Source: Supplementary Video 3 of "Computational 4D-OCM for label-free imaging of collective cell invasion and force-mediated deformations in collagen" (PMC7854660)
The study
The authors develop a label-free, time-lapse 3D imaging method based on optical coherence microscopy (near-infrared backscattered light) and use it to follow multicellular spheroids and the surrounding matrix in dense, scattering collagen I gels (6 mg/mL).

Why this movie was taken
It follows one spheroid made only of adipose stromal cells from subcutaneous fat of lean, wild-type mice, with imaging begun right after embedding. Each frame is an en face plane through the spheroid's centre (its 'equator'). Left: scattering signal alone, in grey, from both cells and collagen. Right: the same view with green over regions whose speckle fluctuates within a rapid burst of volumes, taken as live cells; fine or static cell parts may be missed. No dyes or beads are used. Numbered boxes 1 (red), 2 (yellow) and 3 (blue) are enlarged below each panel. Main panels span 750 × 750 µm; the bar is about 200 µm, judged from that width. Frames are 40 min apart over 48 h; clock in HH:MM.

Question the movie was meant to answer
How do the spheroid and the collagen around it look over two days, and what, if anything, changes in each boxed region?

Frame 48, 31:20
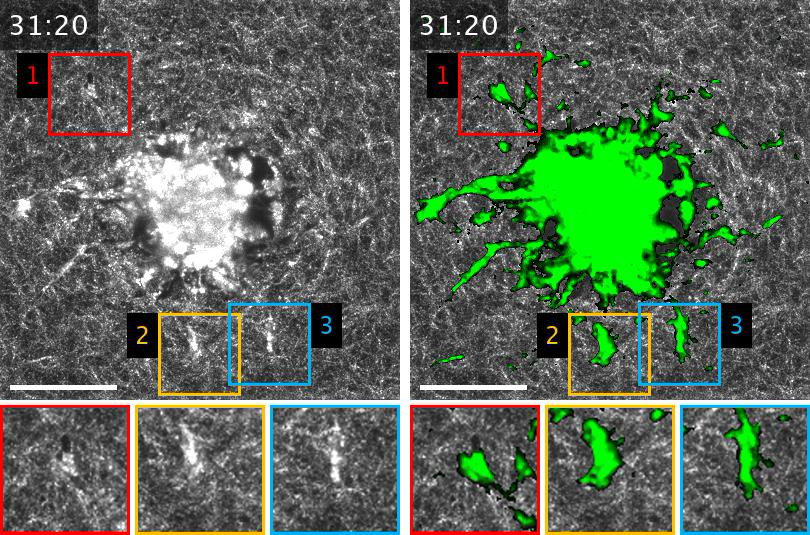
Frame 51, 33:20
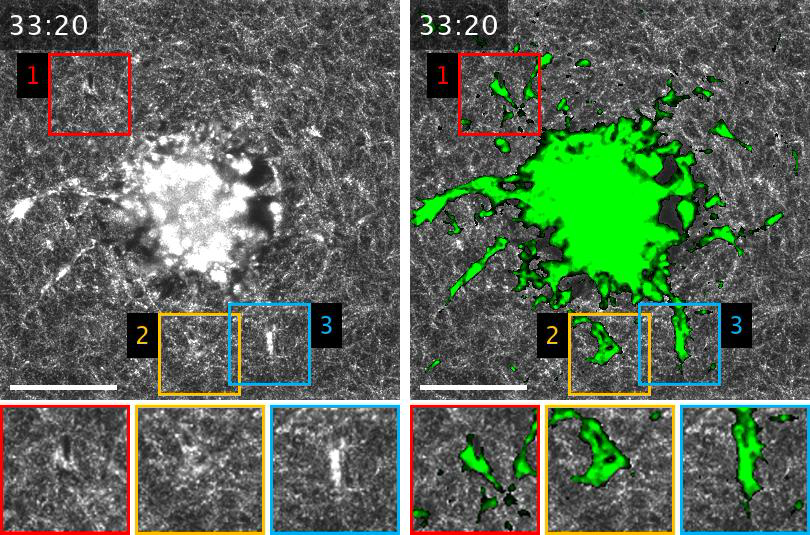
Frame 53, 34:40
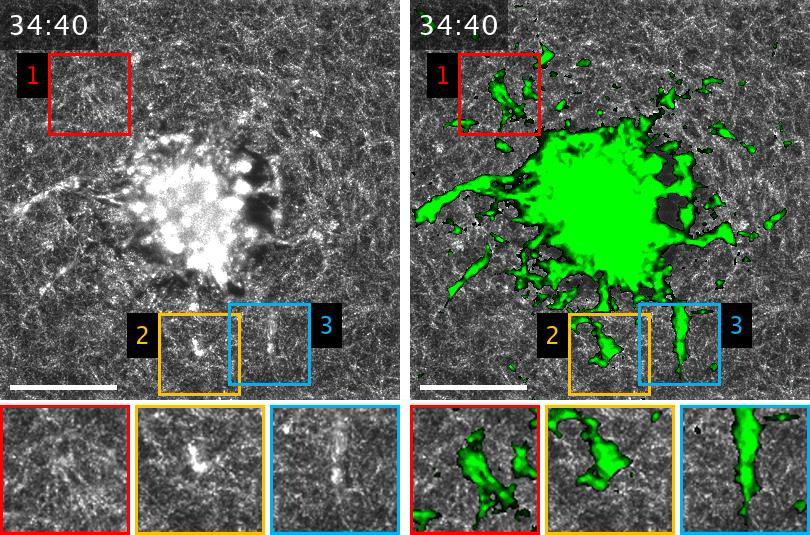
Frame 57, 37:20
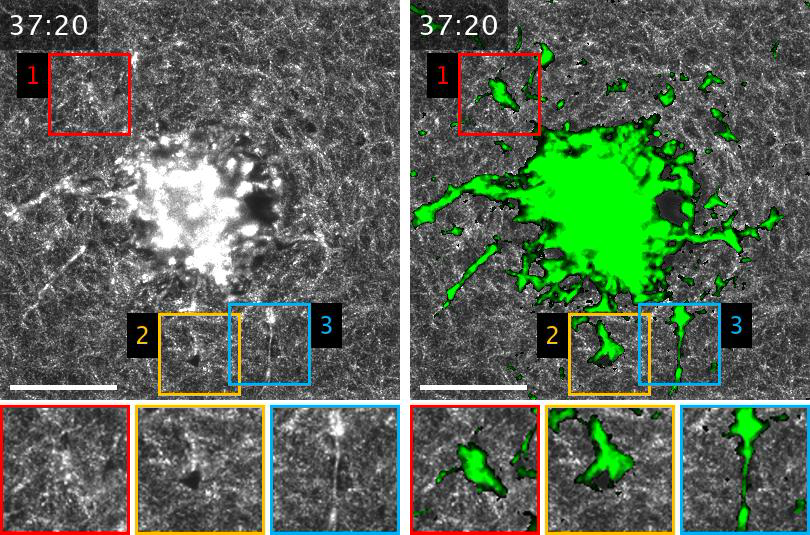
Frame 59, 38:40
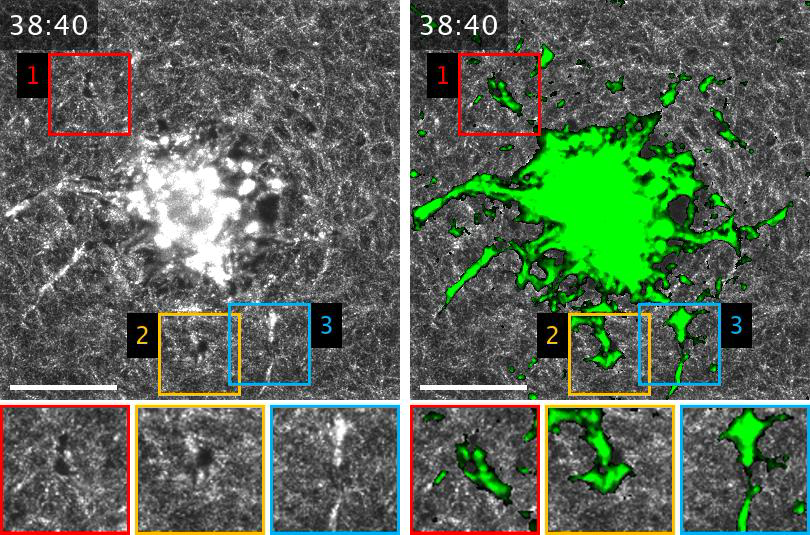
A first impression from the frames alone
Cells that first look bright in the collagen later border sharp, dark, motion-free spaces. Seen: boxes 1 and 2 start as plain mesh, gain a bright live cell, and later show dark motion-negative spaces where a cell or arm had been (box 1 from 30:40, intermittently; box 2 from about 35:20, largest and sharpest at 43:20-48:00). Box 2's space reaches about 20 by 40 µm and scatters as little as the gap beside the core. Similar pockets multiply near the spheroid after about 38:00 but not far away. Established: stromal cells can open collagen by proteolysis or by pushing. Inference: resident cells open local holes many hours after arriving, so deformation comes first and matrix opening is late. A quiet, low-scattering cell interior such as a nucleus or vacuole is the main rival, especially in box 1.

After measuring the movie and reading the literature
Dark spaces appear where stromal cells had sat
Fat-derived stromal cells that had settled in a dense collagen gel later left dark, still pockets inside the area they had occupied; the paper already shows these pockets and calls them likely enzyme-dug voids, a cause nobody tested here.

What could not be tested comes first. There is no depth stack, membrane label or protease inhibitor, so whether the dark spaces are empty, and what made them, remains inference.

The dark pockets themselves are real. In all three enlarged regions the collagen begins as plain mesh, a bright live cell enters, and later a sharp dark space appears beside what remains of it. Box 1 has a brief spot at 30:40-32:00 that closes, then a lasting space from 38:40. Box 2 starts at 35:20 and ends about 33 by 20 µm, as dark as the gap beside the core. Box 3, which the first reader left out, shows the same. Lateral drift, splicing and brightness change do not explain it.

Because the authors chose those boxes, I counted lasting dark objects across the whole plane. Of 23, five were there early, as pores or label edges. The other 18 first darkened between 27:20 and 42:00, and all 18 had earlier been labelled as live cell, far more than the same shapes placed elsewhere at the same distance. Ten lie outside the boxes. In a second stromal spheroid 10 of 12 new objects had a cell history, but two did not, and most lay near the core where that is expected anyway. The co-culture showed none in its gel, though few cells entered that plane.

So in this spheroid the pockets are parts of former cell footprints. That fits a cell which removed or displaced collagen and then drew back or left the plane. It does not show that opening is late: a cell hides its own hole, so the frames date exposure. It fits nearly as well with a quiet nucleus, vacuole or unlabelled cytoplasm, and the authors' own comparison shows fluorescent cells with no speckle label, which they attribute mainly to optics, registration and fixation. Digestion is plausible in dense collagen; lasting channels can also be pushed open without proteases in plastic gels. I saw no bright compacted rim.

The boxes suggested a shared moment near 38-42 h. The full count weakens this: 12 of 18 start at 37:20-42:00, and half of those in the second spheroid.

The paper already reports the finding. Its text defines such voids, including areas cells vacated, and Fig. 3c arrows them in these same boxes and suggests MMP activity. The count and pixel history are small additions from one plane. The observation is sound, but it is the movie's intended result.

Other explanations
1. Quiet low-scattering cell part (nucleus, vacuole, unlabelled cytoplasm): about 20-25% for box 2's late space, about 40% for box 1's spot at 30:40-32:00. For: all 18 lie in former cell footprints, which this rival also predicts; dark patches sit between green parts at frames 59-61; Fig. S16 shows fluorescent cells with no speckle label, 82,024 missed voxels against 42,692 shared (authors blame mainly optics, registration and fixation). Against: box 2's space is 33 x 20 µm, lasting, beside the live strand, and as dark as the core gap.
2. Cell left the plane, leaving the cavity: compatible with the best reading, about 40% as the way the cell was lost; not testable.
3. Plane shift onto an older cavity: about 5%. No jump, but slow decorrelation from frame 1 cannot be separated from slow axial motion.
4. Pushing rather than digestion: about 30-40% as main contributor; inward mesh motion of about 2 µm in 48 h does not test local pushing.
5. Threshold noise or pre-existing pores: explains 5 of 23 objects in the main movie and 6-8 of 18 in Video 1, not the 18 new ones.
6. Display scaling: <2%.

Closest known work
Nearest: PMC7854660 (opened), the source, with the same voids, boxes and proposed cause. What is left as new is only the count and pixel history: 18 of 18 new pockets inside former cell footprints, with onset times.
PMC6175826 (opened, passages): cancer cells leave lasting channels in plastic synthetic gels without proteases, with densified edges; channels persist after lysis. Same idea of a cell-made space outlasting the cell; different gel, cells, size (2-3 µm) and a demonstrated pushing mechanism.
PMC10753497 (opened, passages): MV3 tumour cells at collagen interfaces; GM6001 cut collagen degradation by about 90%, the test missing here.
PMC3181246 (opened, passages): collagen reflectance with Marimastat in prostate cells; bulk fibril measures, no single voids.
PMC6342997 (opened, passages): cites fibroblasts making tracks for followers; no void timing seen.
PMC7892880 (not opened, abstract only): stromal spheroids remodel collagen I by days 5-7.

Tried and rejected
Lateral drift or splice: rejected. Chance overlap: rejected for the boxes (random shifts p = 0.0035, 0.003, 0.025) and for the 18 by a distance-matched null, less telling near the core where the null reaches 0.74. Before the first pocket appeared anywhere (frame 47), only 64% of box 2's void pixels had been green, so its cell moved over part of the site later. A common 38-42 h event: suggested by the boxes, weakened by the full count. Mesh correlation recovers near frames 62-64 in both stromal movies, cause unknown. Bright rim from pushing: not found. Recoil of the gel: not seen; inward motion slows from about frame 41, before most voids. First gap window included bright cells and was replaced in a check. A check's Video 1 count includes 7 dark objects at frame 1 that vanished, so a check replaces it. A check's counts include box-label edges. Void onset as date of matrix opening: rejected.

